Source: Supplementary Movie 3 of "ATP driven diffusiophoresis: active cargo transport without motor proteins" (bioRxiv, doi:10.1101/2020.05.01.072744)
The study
The authors reconstitute the purified E. coli proteins MinD (an ATPase) and MinE (which activates it) on a flat supported lipid bilayer, without cells, and ask whether and how they affect unrelated membrane-bound molecules. The synthetic cargo is a DNA origami rod (110 x 16 x 8 nm) anchored to biotinylated lipids through a chosen number of streptavidins; "cargo-n" carries n of them.

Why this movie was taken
Two cargo species differing in streptavidin number are placed in the same chamber with MinD and MinE. ATP is added directly before t = 0 s to start self-organization. Confocal time-lapse of the membrane, about 14 s between frames, clock printed (0 to 1094 s). Panels left to right: MinD (30% EGFP-MinD, green), cargo-2 (Cy3B, magenta), cargo-42 (Cy5, cyan), overlay of both cargoes, overlay of all three. MinE and streptavidin are unlabelled. The drawing on top is a schematic. Scale bars 50 µm.

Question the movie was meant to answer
After ATP addition, how are MinD and each of the two cargo species distributed on the membrane over time, and how do these distributions relate to each other?

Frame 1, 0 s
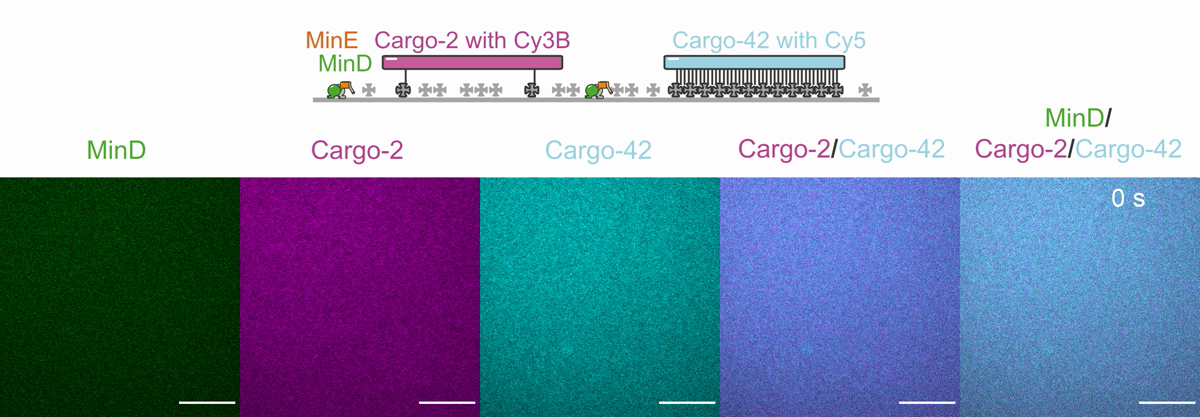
MinD and its activator MinE form a reaction-diffusion system, here rebuilt on a flat lipid bilayer. In earlier work, MinD that binds ATP dimerises, inserts its amphipathic helices into the membrane and recruits more MinD. MinE then binds it, triggers ATP hydrolysis and releases MinD to the solution, where it exchanges ADP for ATP before rebinding. In *E. coli* this cycle drives the pole-to-pole oscillation that positions the division site; on open bilayers it makes travelling waves or standing patterns. The two DNA origami rods have no known specific affinity for either protein. They share the same body but differ in their grip on the lipids: cargo-42 carries 21 times as many streptavidins as cargo-2, so it should occupy more membrane area and diffuse more slowly. The experiment asks whether the Min cycle can redistribute such bystanders, and whether it treats the two differently.

At 0 s, just after ATP addition, the system is still unpatterned. EGFP-MinD gives only a weak, even signal, as expected if most of it has not yet bound the membrane. Both cargoes already cover the bilayer and are thoroughly mixed, with no domains in either; the gentle shading across their fields is probably uneven illumination.

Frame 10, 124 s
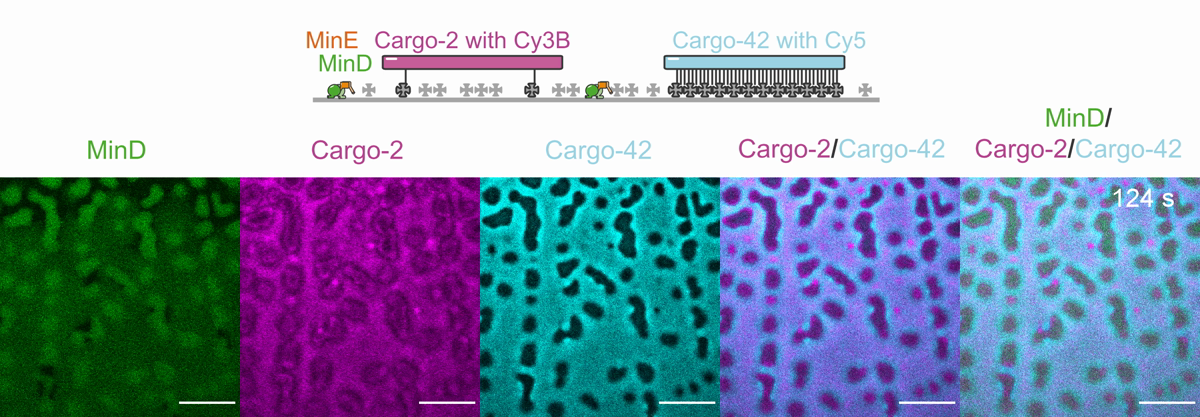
MinD has gone through one round of collective binding and release, and the cargoes have been sorted along with it. It first loaded evenly onto the bilayer, then began clearing near the lower edge at about 55 s. By 83 s it survived only in patches, with the membrane between them nearly empty, as expected if MinE-triggered hydrolysis outpaces attachment there. MinD is now rebinding between the patches, again from the lower side upward, and small gaps are opening along the edges of some older patches, so the pattern may be starting to invert.

Both cargoes became depleted under the MinD patches, but on different courses. Cargo-2 responds slightly first: at 69 s it is already a little more depleted than cargo-42 in the middle of the field. Cargo-42 then overtakes it, falling to about a third of the surrounding level by 124 s and concentrating around the patches in bright rims. Cargo-2 meanwhile recovers to about 80% inside the patches and is lowest in rings around them, roughly where cargo-42 has piled up. Probably MinD pushes the many-anchored rods outward by friction or crowding, and these displace cargo-2. Cargo-42's holes persist as MinD's contrast fades, suggesting that it diffuses back slowly.

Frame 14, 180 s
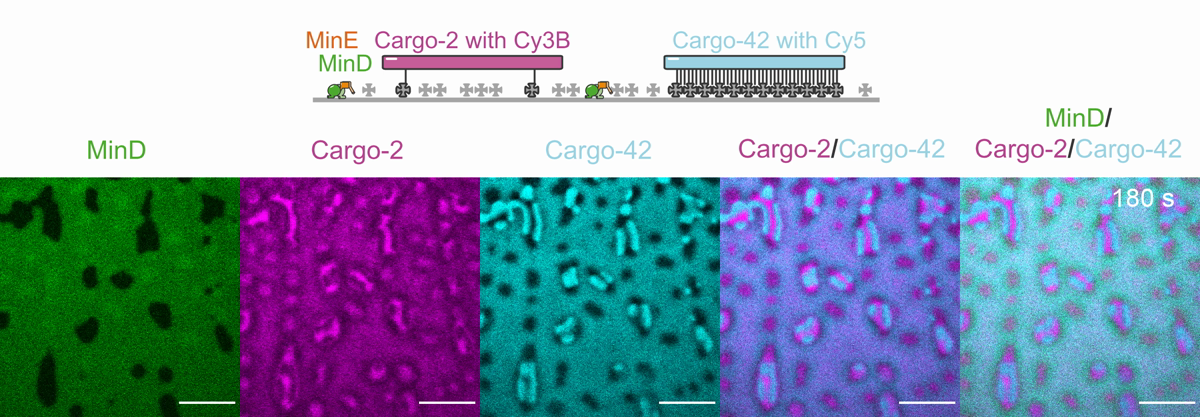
MinD has inverted its pattern, rebinding into a nearly continuous carpet that grows denser through 180 s and leaves a few sharp MinD-free holes. These lie almost only on the sites of old patches. Several began as slits along patch edges, some in parallel pairs, which widened and by 166 s had merged across the former patch. MinE-driven release probably outpaces attachment there, though MinE is unseen.

Both cargoes now accumulate in these holes but stay segregated. Cargo-42 fills strips along the old patch borders, while cargo-2 fills the former patch interior, most clearly where one cargo-2 strip lies between two cargo-42 strips. Probably the dense MinD drives both inward, cargo-42 from its piled-up rims, compressing cargo-2 into the remaining space.

Under the carpet, many old cargo-42 gaps persist with blurred edges, and cargo-2 and slightly more MinD occupy them. The first pattern thus survives as a memory in the slow cargo, perhaps because cargo-42 leaves less membrane for the others.

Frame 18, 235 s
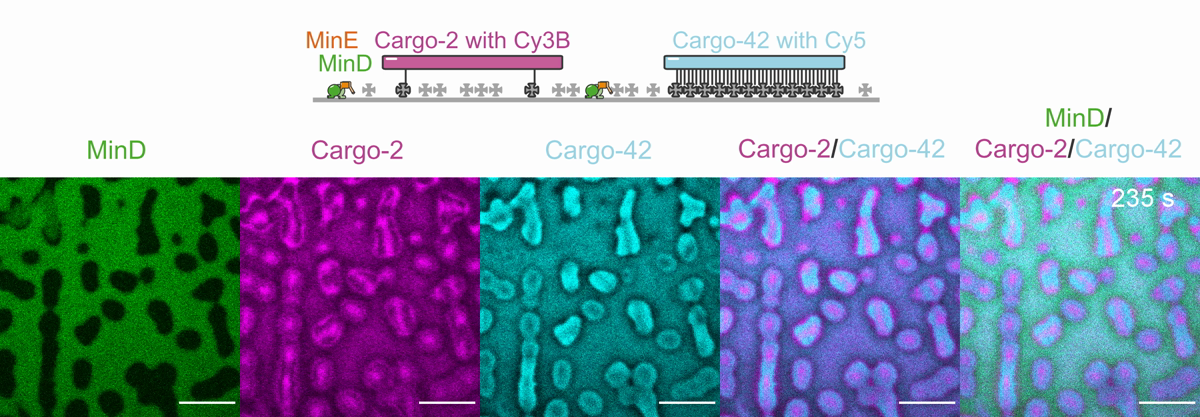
MinD is turning its carpet into a more regular array of holes. As the carpet brightens, new MinD-free spots appear through 194–235 s, widen within a few frames, and some join into chains, while most older holes barely grow. Probably MinE-triggered release starts locally, then rebinding balances it at the hole edge. At the upper left, MinD is refilling one large branched hole from about 221 s, so not every hole is stable.

Nearly every new hole still opens on or beside a former MinD patch, many as single spots at old cargo-42 gaps, where cargo-2 is enriched. The second pattern is therefore inherited from the first. The rods may not carry this memory: in a companion chamber with streptavidin but no rods, MinD also opens its holes over its old patches. Retained MinE is another candidate.

Inside these new holes cargo-2 holds the core, with cargo-42 in a ring around it. In several older holes cargo-42 fills most of the area, leaving cargo-2 at rims and seams. Darker halos of both cargoes in the surrounding carpet suggest inward transport from the adjacent membrane, with arrival order shaping the segregation.

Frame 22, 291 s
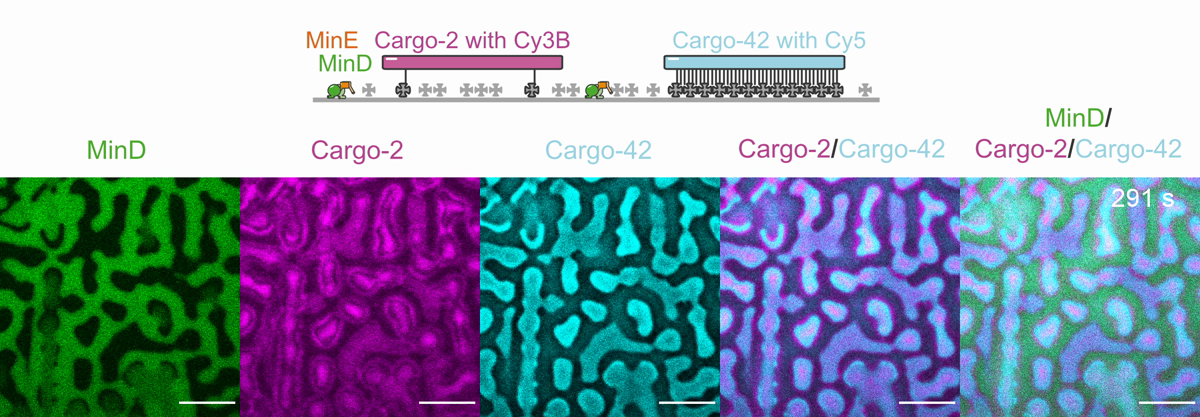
MinD is breaking its carpet into a labyrinth of bands, so the regular array of holes I described was only a passing stage. New gaps open in the broadest stretches of carpet at 249 s and by 263-277 s have become channels, several curving around older holes and leaving MinD bands of similar width. This suggests that MinE-driven release and rebinding select a spacing.

Meanwhile MinD rebinds in some older holes. In the lobed hole and the long channel, weak signal appears inside at 263-277 s and spreads, leaving a thin MinD-free rim; at the upper left only a U-shaped slit survives. Probably MinE persists at the old border, as in other Min patterns, where it trails MinD bands.

Cargo-42 enters the new channels and is cleared strongly from the brightening bands; cargo-2 follows with weaker contrast. New channels hold the two more evenly mixed than older holes. In refilling holes cargo-42 largely remains, so its redistribution lags MinD, though at the upper left it already lines the slit.

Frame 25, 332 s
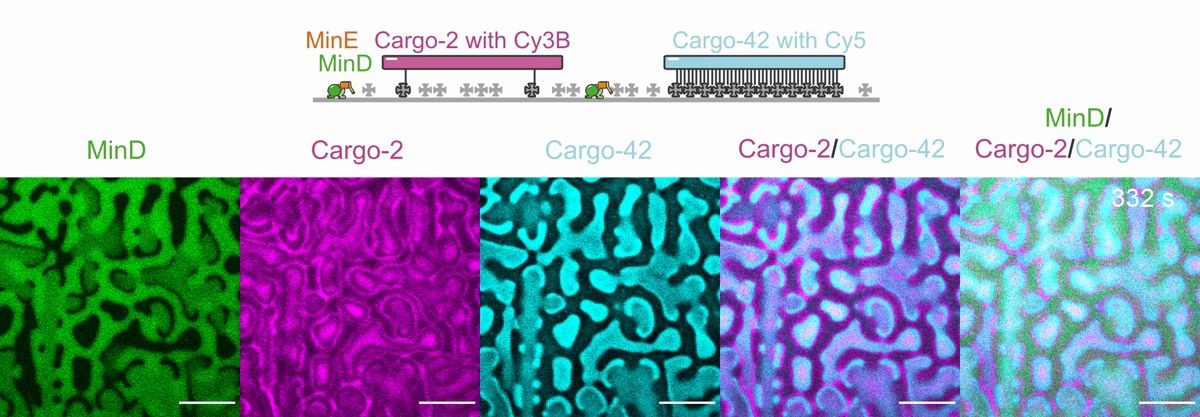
MinD is dismantling its labyrinth, so that too was a passing stage, not the settled spacing I suggested. It rebinds in the newer branched channel on the right as well as in older holes, usually spreading as a faint front from one side and leaving a thin MinD-free crescent at the opposite border. By 332 s it has filled most of the long channel on the left, while several compact holes stay empty. Release continues elsewhere: a spot opens in the upper-left carpet by 318 s and widens, and the nearby U-shaped slit joins neighbouring gaps. The crescents fit retained MinE at old borders, though it is unseen.

Cargo-42 mostly stays in the refilled areas, where MinD remains dimmer than in the bands, perhaps because the rods occupy membrane. It also collects in the crescents and in the pinholes along the left channel. Cargo-2 rearranges sooner, from broad cores into thin lines that outline cargo-42 domains and lie on their MinD side. Probably its fewer anchors let it move faster, while cargo-42 takes the gaps and squeezes it out to the MinD edge.

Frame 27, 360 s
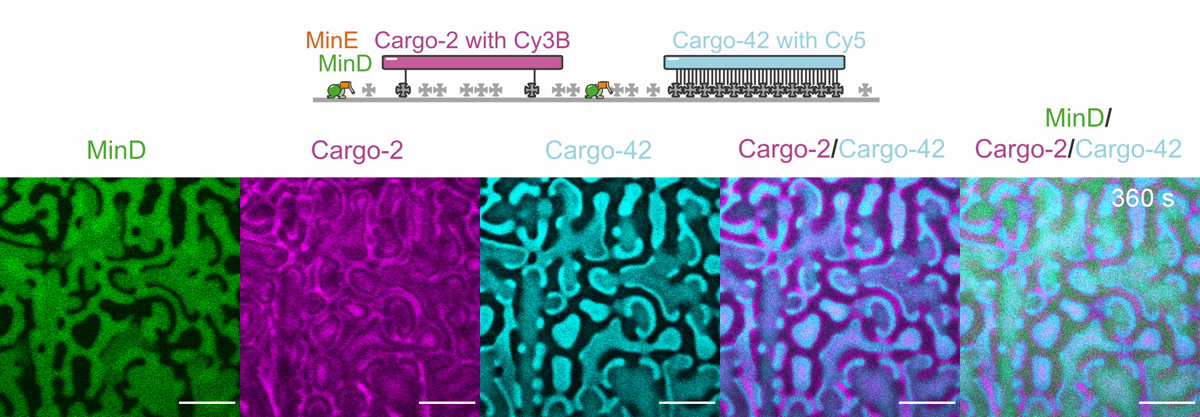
MinD is converting its broad channels into narrow slits, as rebinding spreads across old MinD-free areas while release persists at their borders. In the long, forked channel at lower centre, a faint front enters from the lower left, fills most of the left arm by 346 s and brightens by 360 s, leaving a star-shaped gap at the right. Areas refilled earlier now nearly match the neighbouring bands, but compact holes still resist. At the upper left, a round hole has lengthened and joined the star-shaped gap below it, so MinE-driven release is probably still opening carpet there.

Cargo-42 is now responding: it thins inside refilled areas and gathers in bright lines along the slits, most clearly around the branched area on the right. It therefore does not simply stay behind, as I suggested at 332 s, but follows MinD after a delay of tens of seconds, as if the densifying MinD sweeps it slowly outward. The newly filled left arm still holds much of its cargo-42. Cargo-2 outlines cargo-42 domains and builds up in pockets between them. In the curved band between two parallel slits at centre-right it has doubled since 291 s although MinD is still bound there, probably squeezed in by the cargo-42 on both sides.

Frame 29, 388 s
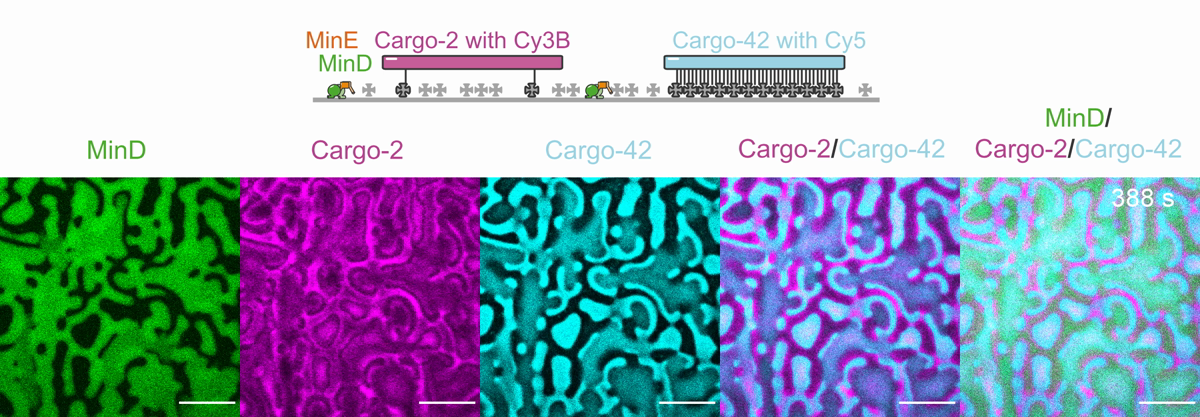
MinD is losing its narrowest bands while its broad areas become denser. In the centre-right, the thin curved band between two parallel slits shrinks at 374 s and is gone by 388 s, merging them into one wide gap; bands in the upper centre and lower right also give way. Perhaps MinE held at both borders overwhelms rebinding across so narrow a strip. Elsewhere MinD rebinds: it fills most of the star-shaped gap ending the lower-centre channel, and faint signal enters the upper-left junction and the head of the upper-centre hole.

The vanished curved band shows where its cargo came from. Cargo-2 lies as a bright arc in the opened space, but it was already concentrated beneath the MinD band before release, so it did not rush into an empty gap. Cargo-42 still sits in lines along the two former slits and is only starting to enter from them. Probably those two lines confined the weakly anchored rods to the strip; their crowding there may also leave MinD less room. Cargo-42 is also thinning inside the recently refilled left arm and sharpening along its edges, consistent with delayed outward sweeping.

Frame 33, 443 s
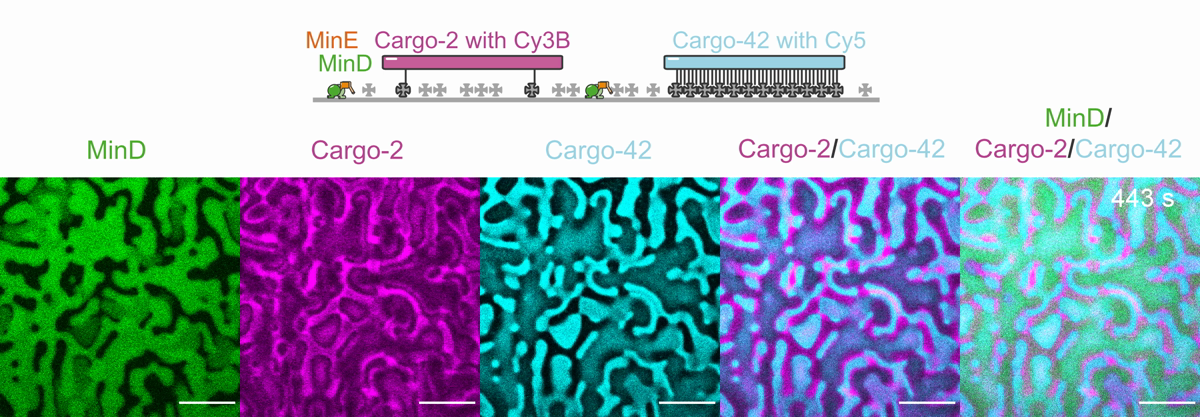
MinD is now refilling even the compact holes, so their resistance at 360 s was only a delay. The elongated hole at lower left shows faint signal by 415 s. The triangular one fills within about two frames by 443 s, leaving thin MinD-free margins. The wide gap formed at 388 s also refills from 401 s, narrowing to a curved slit along its outer border. Release persists beside this: between two short parallel slits left of centre, the MinD strip shrinks to an island in a ring-shaped gap by 443 s, probably because MinE at both borders outpaces rebinding, as in the earlier curved band.

Cargo-2 was again concentrated in that strip while MinD still covered it, and stays as a bright core between two cargo-42 lines. Its build-up before MinD is lost thus recurs in doomed strips. Cargo-42 still fills the triangular area, confirming its lag, but it has now flooded the former curved band, rising more than twofold since 388 s while cargo-2 there stays high. The many-anchored rods therefore join cargo-2 in the opened space before displacing it, probably driven in by the densifying MinD around it.

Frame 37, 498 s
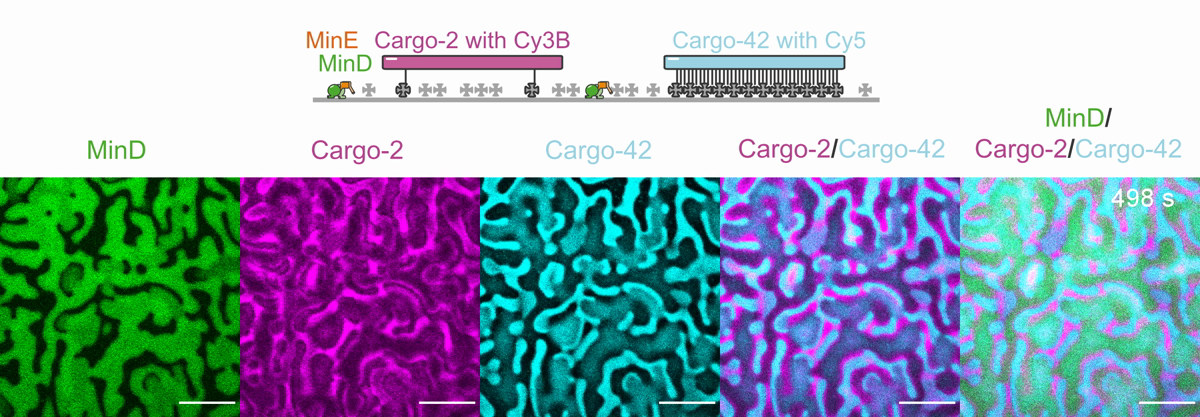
MinD is now running the full open-and-refill cycle at single sites. In the ring-shaped gap left of centre, its last island disappears by about 457 s. MinD re-enters from the lower right side at 471–485 s and fills most of the hole by 498 s, leaving a thin MinD-free rim. A freshly emptied site can thus rebind MinD within about 40 s. Probably MinE has been used up or has dispersed from the interior but lingers at the border.

The same loss recurs beside the refilled triangle: the narrow MinD strip between its right margin and a neighbouring slit thins from 471 s and is an island by 498 s. This supports the idea that two flanking release zones erase a thin band. Nearby, the curved slit narrows and joins its neighbour into one long line.

Cargo-42 now thins inside the triangle and sharpens along its edges, the expected delayed sweeping. In the opening strip cargo-2 rose well before MinD was lost, as in the two earlier strips, and cargo-42 enters only now. The refilled ring still keeps its cargo-2 core within cargo-42, so both cargoes lag MinD there.

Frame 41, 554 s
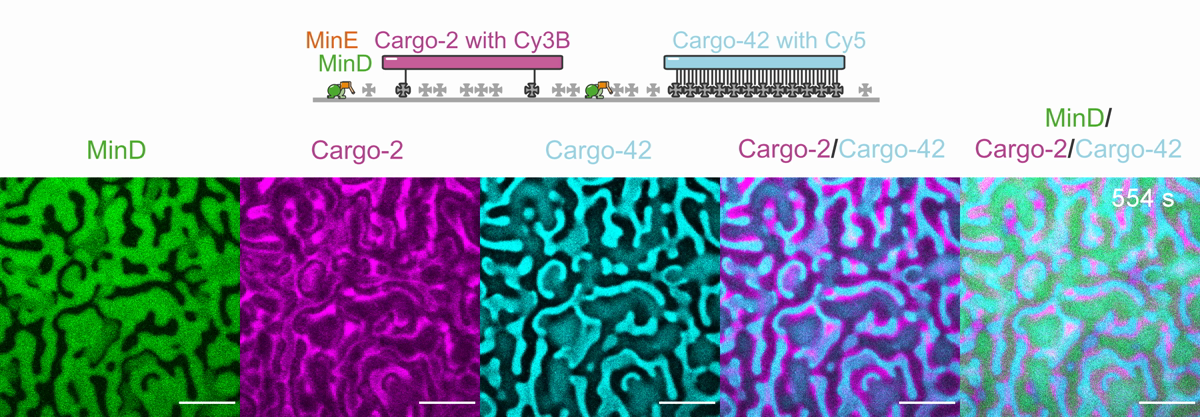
MinD is repeating the open-and-refill cycle beside the triangle, making it a recurring step rather than a one-off. Its last MinD island there fades by 526 s, joining two slits into one gap. By 540 s a faint front enters from the triangle side, and by 554 s it has crossed most of the gap, leaving a narrow MinD-free border on the far side. Meanwhile a new spot opens in the carpet beyond that border and lengthens along it, so MinE-driven release probably shifts outward ahead of the rebinding front. At the upper left, MinD likewise enters the wide junction from 540 s, while pinholes in the adjacent carpet enlarge and one joins the hooked slit.

The earlier ring shows the cargoes catching up: its cargo-2 core is spreading and fading beneath the refilled MinD, with a thin outline appearing, and cargo-42 has gathered into a hook along the remaining C-shaped slit. In the newly refilled junction, cargo-42 still lingers, again lagging MinD. Both cargoes also remain in the gap beside the triangle as MinD returns.

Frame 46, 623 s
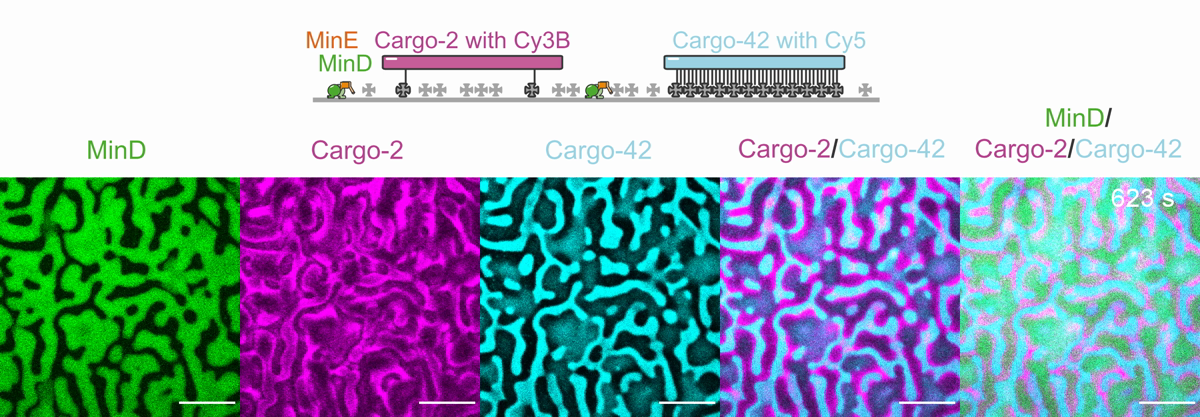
MinD is nearing a steadier labyrinth of dense domains and narrow channels: large refills finish, and most slits now shift only modestly. The gap beside the triangle is completely refilled by about 582 s, and the upper-left junction closes into the carpet too. Release persists on their outer sides. The new slit beyond the triangle widens and joins the old border, breaking the strip between them and leaving a small MinD island that survives to 623 s. Loss of such flanked strips is therefore not always complete within a few frames. Faint signal re-entering the upper-left channel at 623 s shows that cycling continues.

Cargo-42 catches up as MinD stabilises, sharpening into lines matching the MinD-free network, including a ring around the island. Its exit from refilled ground is slow: a thinning haze still lingers in the junction, the gap and the triangle, and the gap also keeps a compact cargo-2 spot beneath MinD. Elsewhere cargo-2 mostly outlines the cargo-42 lines, between cargo-42 and MinD. Probably longer-lived MinD domains give the slow, many-anchored rods time to fill channel cores and confine cargo-2 to the edges.

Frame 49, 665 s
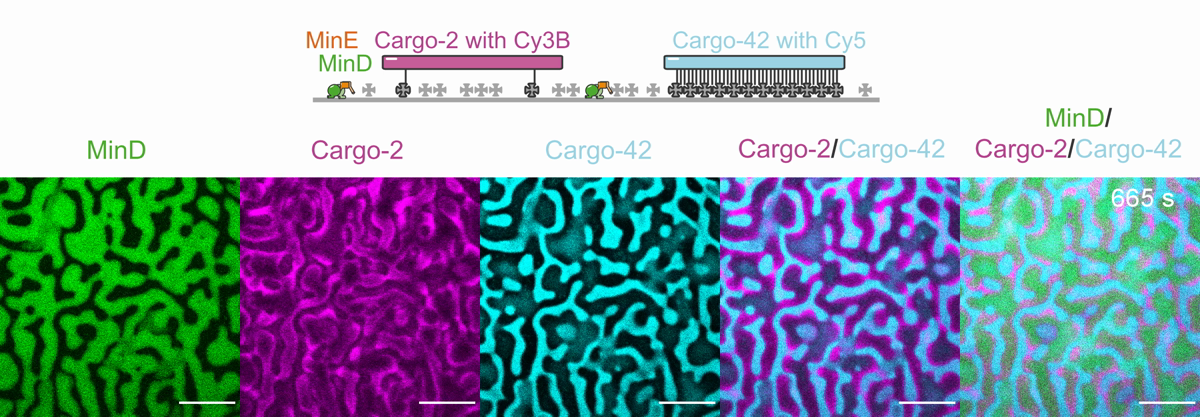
MinD keeps most of its labyrinth in place and still cycles at a few sites, so 623 s was a slowing rather than a stop. In the upper-left channel, the faint signal seen at 623 s spreads until MinD covers much of it by 651–665 s. Weak signal also enters gaps to the right of the former triangle. Within the triangle, MinD opens a new hole: a spot appears by 637 s and widens to a sharp, empty gap by 665 s. MinE-triggered release probably restarts locally in carpet that looked settled, though MinE is unseen.

The triangle's lingering cargo-42 haze contracts into this hole, while its surroundings darken; some cargo-2 remains there too. Leftover cargo may thus be swept inward to a new gap as well as outward to old channels, or may itself favour release there. Nearby, cargo-2 concentrates beneath the small surviving MinD island, inside its ring of cargo-42.

Elsewhere cargo-42 stays in the MinD-free network, with cargo-2 along its edges. Cargo-2 is no longer depleted beneath MinD overall: it is now about as abundant under the bands as in the channels, so it is leaving the space that cargo-42 fills.

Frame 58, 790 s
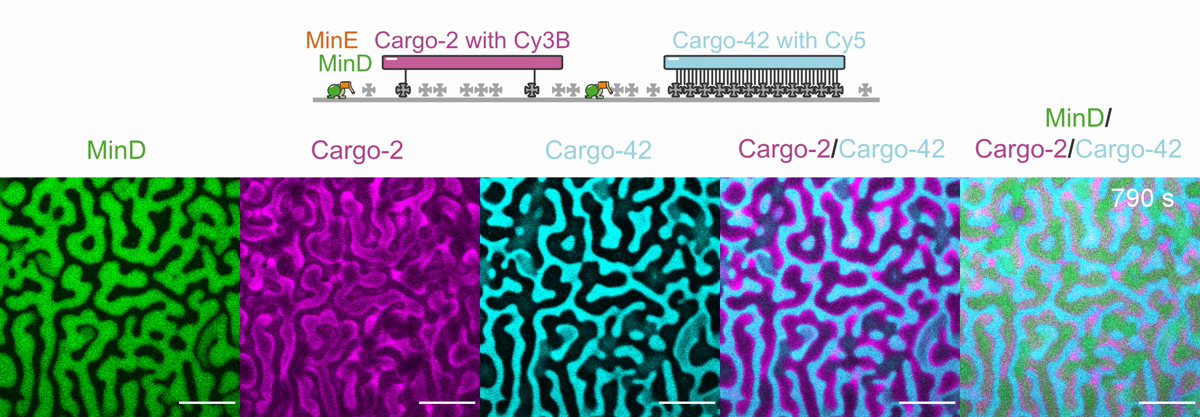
MinD is evening out its labyrinth, opening its broadest domains and refilling wide gaps while most bands hold position. In the upper-centre domain a hole opens by 720 s and enlarges, leaving a closed MinD loop. The wide upper-left carpet, intact for minutes, gains a pinhole by 748 s and two larger holes by 776–790 s. Conversely, weak MinD enters wide channels left of centre, at lower right and within the lower-centre hook from about 734–776 s, again leaving thin MinD-free margins. Release in wide domains and rebinding in wide gaps both favour a preferred band width, so the spacing I withdrew at 332 s now looks plausible, reached through repeated local corrections.

Cargo-42 fills the central hole by 790 s. In the upper-left hole that opens in clean carpet, cargo-2 rises as MinD leaves and cargo-42 lags behind it, so in broad carpet the weakly anchored rod does enter first. The pinhole in older cargo-42 haze collects cargo-42 at once. Cargo-42 lingers in the newly refilling channels, again lagging MinD. Elsewhere it forms a sharper network. Cargo-2 lines this network on the MinD side and is now more abundant beneath the bands than in most channel cores, so the two cargoes are separating as bands live longer.

